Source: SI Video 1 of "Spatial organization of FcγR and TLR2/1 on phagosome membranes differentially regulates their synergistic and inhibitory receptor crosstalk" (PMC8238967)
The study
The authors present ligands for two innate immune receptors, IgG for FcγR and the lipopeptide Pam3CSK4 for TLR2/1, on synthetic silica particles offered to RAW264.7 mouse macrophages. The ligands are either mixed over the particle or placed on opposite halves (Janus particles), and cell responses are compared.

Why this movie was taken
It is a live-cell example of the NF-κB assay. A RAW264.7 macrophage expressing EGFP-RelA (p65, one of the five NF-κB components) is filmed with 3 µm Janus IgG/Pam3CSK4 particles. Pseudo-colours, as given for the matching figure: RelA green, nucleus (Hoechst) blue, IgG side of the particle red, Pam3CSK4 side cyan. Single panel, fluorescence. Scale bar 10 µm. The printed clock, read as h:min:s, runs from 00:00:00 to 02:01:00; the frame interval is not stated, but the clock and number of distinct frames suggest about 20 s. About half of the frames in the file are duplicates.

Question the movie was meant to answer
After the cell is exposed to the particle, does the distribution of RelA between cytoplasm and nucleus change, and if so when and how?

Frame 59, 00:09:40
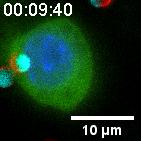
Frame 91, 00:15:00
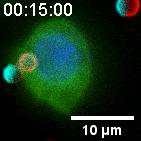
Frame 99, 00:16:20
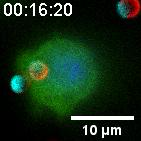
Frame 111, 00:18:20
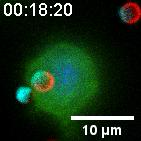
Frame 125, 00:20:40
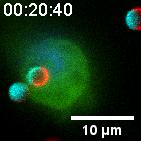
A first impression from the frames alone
The two cell-side particles stay about one particle diameter apart for some 18 minutes, then separate, which may mark release of a linked pair or phagosome closure. From 0:09:40 to 0:27:20 the centre spacing stays near 3.5–4.2 µm by eye although the cell reshapes repeatedly and the second particle slides around the first. Faint IgG-channel signal lies between them at some times. By 0:31:00 the spacing is about 4.5 µm, and by 0:41:20 about 5 µm, with RelA-filled cytoplasm now between them. The notes treat the second particle as attached to the cell. The near-contact spacing allows another reading: it was stuck to the first particle, or both sat in one open cup. If so, the first phagosome could not have been fully sealed until about 0:27–0:31, roughly when cytoplasm is seen closing around it. This would give a closure time without a membrane label and shorten the apparent uptake-to-RelA delay. Linkage and closure are inference.

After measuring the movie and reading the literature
Two neighbouring beads carried by one macrophage
In one cell, two beads side by side at the edge of an immune cell move together for about 11 minutes without being rigidly joined and probably drift apart later, and the movie cannot tell what holds them together or when the first bead is sealed inside.

What cannot be tested comes first: there is one pair, one cell, one movie, no membrane or outside-access label, and no depth. What holds the two particles together, and when the inner one is sealed, are therefore untested.

What is seen is narrower than the first reader wrote. From 16:00 to 27:20, in 34 of 35 frames, the spacing is 4.05 ± 0.24 µm while each particle moves over two to three micrometres. Their steps are correlated (0.61, 0.67) beyond whole-cell motion (0.51, 0.69), and a second tracker agrees. A fixed object shows a steady stage. The off-cell particle is an imperfect control: it is partly cropped and correlates in one axis, not the other.

Several measurements go against the described plateau and split. Before 14:40 the second particle is cropped or undetected. Spacing rises gradually, from 3.5 µm at 15 min to 4.3 µm at 20–24 min, instead of holding and then jumping. After 32:40 only 3 of 29 frames are uncropped, and identity is interrupted. The tracked point on P2 is its outward cap; fitting the whole sphere gives 3.4–4.1 µm at 20–24 min, so contact and a small gap both fit. The red between the particles is at least partly P2's own IgG side.

A rigid doublet is excluded for this pair: P1's IgG side swings from facing P2 to facing away while the line to P2 stays at 204–215°.

I first preferred two particles bound separately to one moving edge. The test did not favour it: edge position beside P2, in fixed directions, explains only 11–16% of P2's motion, and P1–P2 coupling remains (0.46, 0.71). A finer membrane movement could still do it, but so could soft contact. I now give 0.50 and 0.30.

The closure reading has no support but is not excluded. Green around P1 shows no step at 27–31 min, and green between the particles falls instead of appearing. P1's distance to the edge does rise slowly. The SI calls the movie epi-fluorescence, so cytoplasm above or below can mimic enclosure; the shortened uptake-to-RelA delay cannot be derived.

The paper shows the second particle in Fig. 4a at 0.5 h without comment, and touching particles in Figs 1b and 2a. The nearest opened paper, PMC11596049, shows macrophages swallowing or separating coupled beads. What is left is a single, ordinary instance.

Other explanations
1. Soft or rolling contact between the two particles, or a flexible link, later lost. For: near-contact spacing after correction; coupling left after cell and edge motion; touching particles in Figs 1b and 2a. Against: rigid form excluded for this pair; spacing drifts; how the pair came together is off-crop. Probability 0.30.
2. Both in one open cup until 27–31 min, parting marks closure. For: adjacency; spacing rises after 31 min. Against: no step in green around P1 (lowest sector 0.90 at 24–31, 0.91 at 31–32 min); P1-to-edge distance moves only from 3.25–3.33 to 3.45–3.69 µm toward W–SW, then 3.65–4.05 µm at 31–32 min, a gradual rise that fits slow drawing-in and is mildly for later enclosure. The label is cytoplasmic and the SI calls the movie epi-fluorescence, so these measures cannot exclude it. Probability 0.10.
3. Projection, cap-only visibility and crop edge produce most of the plateau and split. For: cap bias, cropping, missing frames. Against: co-movement survives a second tracker. Probability 0.10 as the whole story; contributes anyway.

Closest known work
Nearest: PMC11596049 (opened, passages). Macrophages offered coupled IgG-coated and uncoated beads take them in stepwise, or separate them and take only the IgG bead when the other is held. Same: two adjacent beads at a macrophage, one goes in. Differs: deliberately coupled beads, micropipette, not Janus; here no link is shown.
PMC3022777 (opened, passages): Dictyostelium stalls at the neck of budded yeast and severs, swallows or releases. Differs in organism, true linkage and actin marker.
PMC7948798 (opened, passages): FcγR cups on IgG-coated red cells form in 2–3 min, 3D imaging with labelled membrane. Relevant to timing only.
PMC9512794 (opened, passages): rotation of single phagosomes read from two-part particles. Not about pairs.
Left as new: only this one instance, co-movement of two Janus particles while the inner one turns over.

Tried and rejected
Stage drift: rejected. Whole-cell motion as full cause: rejected. Edge motion in fixed directions as full cause: rejected, and this counts against my preferred reading; coupling also survives removing far-side edge motion (0.37, p = 0.016; 0.69, p < 0.001). Rigid doublet: rejected for this pair; caveats are 2D projection and P2 cropped before about 14:40. Spacing as a closure clock: no step found, but the label cannot date closure. Detections near 1.9 µm at 34:00–38:00 were P1's own cap and were dropped. P1 fitted radius hit its 11 px limit and was not used as a size.

